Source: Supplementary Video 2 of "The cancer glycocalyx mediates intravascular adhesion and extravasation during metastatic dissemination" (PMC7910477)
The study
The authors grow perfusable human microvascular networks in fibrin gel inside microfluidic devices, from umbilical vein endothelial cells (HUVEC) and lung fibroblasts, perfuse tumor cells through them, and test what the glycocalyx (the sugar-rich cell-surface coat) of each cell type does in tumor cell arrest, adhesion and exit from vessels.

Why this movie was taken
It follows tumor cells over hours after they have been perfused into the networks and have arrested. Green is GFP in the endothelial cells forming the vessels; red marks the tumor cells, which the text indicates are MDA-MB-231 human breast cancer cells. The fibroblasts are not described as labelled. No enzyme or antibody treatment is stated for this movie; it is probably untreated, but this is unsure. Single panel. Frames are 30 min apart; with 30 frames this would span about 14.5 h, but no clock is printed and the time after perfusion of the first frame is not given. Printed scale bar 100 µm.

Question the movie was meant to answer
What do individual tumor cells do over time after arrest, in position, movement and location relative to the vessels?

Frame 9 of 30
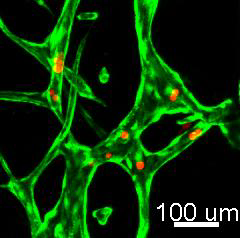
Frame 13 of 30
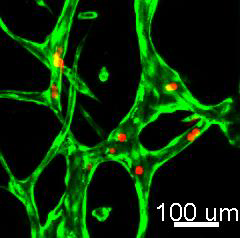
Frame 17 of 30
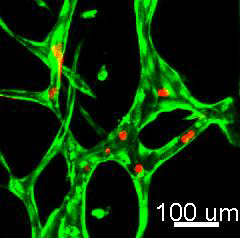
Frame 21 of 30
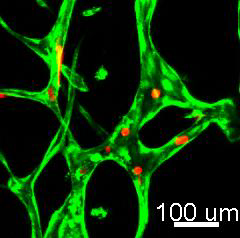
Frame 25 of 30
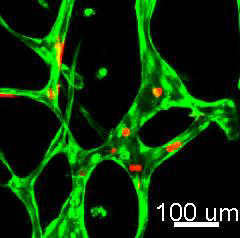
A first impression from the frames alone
Tumor cells probably divide inside the vessel, and the daughters stay paired; one pair travels as a unit. One round body becomes two smaller, similar bodies at frame 8, and another does so at frame 24. The first pair stays in contact from frame 9 to 30 and moves tens of micrometres along the limb to the central junction, usually aligned with the vessel. Two probable divisions among about ten arrested bodies in 14.5 h means arrest does not stop the cell cycle. Joined daughters that move together would make small clusters inside the vessel without any clustered arrival. That is relevant because clusters seed metastases more efficiently in other work. There is no nuclear marker.

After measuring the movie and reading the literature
Arrested tumor cells appear to divide inside vessels
In one film of a lab-grown vessel network, 2 of about 10 stopped cancer cells each became two equal, smaller bodies of the same total estimated volume, as in cell division, and stayed in contact to the end, though no nuclear label proves it.

No nuclear label exists for this movie, so division cannot be proved. The question is how well the visible bodies fit it. In one field of one device, 2 of about 10 arrested tumor cells split in 14.5 h.

A large cell in the right-hand loop is a single round body about 22 µm wide for seven frames, then two equal bodies at frame 8. A second, in the lower centre, is single for 23 frames and double at frame 24. A two-disc fit is strongly preferred only after each split, and a cell that stays single is not falsely read as a pair.

Could two overlapping cells have slid apart? Halving a sphere leaves daughters with 0.79 of its radius. I measured 0.78 and 0.80, with total volume 0.94 and 1.03 of the original. In 12,000 simulated stacks per cell, none was as wide as the single body on average. Both pairs begin slightly apart and then close up, as after cytokinesis. I infer division, 85% likely for the first and 75% for the second.

Some measurements pull the other way. The second cell was sometimes as narrow before splitting as its pair was later, and the first pair's lobes grow with time. A third pair, present from frame 1, becomes a single round body by frame 20. Compaction or a lobed cell rounding up would explain that, or less likely failed cytokinesis. It shows that two lobes do not prove two cells and that pairs need not persist.

One of the two split pairs travels: 96 µm in 11 h, roughly lengthwise, while the wall beside it shifts 4-6 µm. Its 9.8 µm/h matches single cells in Supplementary Fig. 3a. Whether it crawls or is carried by slow flow is untested, as are abscission and any effect on metastasis.

Other movies cannot test this. The paper cites the movie for migration and extravasation and never mentions division; none of its five figures shows it, though Fig. 4 has static touching pairs.

Proliferation of arrested tumor cells inside vessels is known in mice, and the benefit of very small clusters in zebrafish. What remains new is two probable divisions filmed in a perfusable human network. For a cycling cell line that is expected. The practical lesson is small: late cell counts may include daughters, and a touching pair need not have arrived together.

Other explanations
1. Two existing cells stacked in z slid apart: about 6% (A), 12% (B). Against: 0 of 12,000 simulated rigid stacks per cell reached the mean earlier width. For: bodies do overlap near A in frames 1-6 (frame 7 is clean), B's width dips to pair-like values in some frames, and deformable cells were not simulated.
2. One cell pinched into a dumbbell without dividing: about 8% (A), 11% (B). It conserves volume too, and C may be such a case in reverse. Against: equal lobes, start beyond contact, last 11 h and 3 h.
3. Death fragments: about 1%. Products stay smooth and bright; A's grow.
4. Drift, display or splice artefact: below 1%.
For A's movement: carriage by vessel remodelling is rejected (wall 4-6 µm against 96 µm). Active migration against slow luminal flow is untested.

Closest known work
Nearest opened: PMC11136671 (Jakab et al., Nat Cancer 2024). 4T1 cells arrested in mouse lung either proliferate intravascularly or extravasate. Same: division without leaving the vessel. Differs: mouse, proliferation from days 3-4, dye dilution and sequencing. Left as new: only two probable single-cell divisions on film in a perfusable human network, within 14.5 h.
PMC12982046 (not opened; snippet) cites Al-Mehdi et al., intravascular origin of metastasis by proliferation: the classic precedent, itself not opened.
PMC8431683 (opened): 2-4-cell MDA-MB-231/MCF7 clusters survive and proliferate better in zebrafish. Differs: clusters made before injection.
PMC8495265 (opened): clusters leave vessels as units; no division-made clusters in passages read.
PMC8331046 (opened): MDA-MB-231 in HUVEC networks; no match for division terms.
PMC9698448 (opened): review of on-chip extravasation; places proliferation after exit.
PMC3382600, PMC4872764 (not opened; abstracts): division under confinement outside vessels.

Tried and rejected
Integrated red intensity: rejected, saturated. Upper-left cluster: overlapping, not countable, so 2 of about 10 is a minimum with an uncertain denominator. Body D as single-cell control: error ratio mostly 0.75-1.0, never below 0.60, so the fit does not invent pairs; the fit does find the visible pair C. Vessel remodelling as cause of A's movement: rejected. Clusters as the general outcome: rejected, C ends as one body and only A travels far as a split pair.

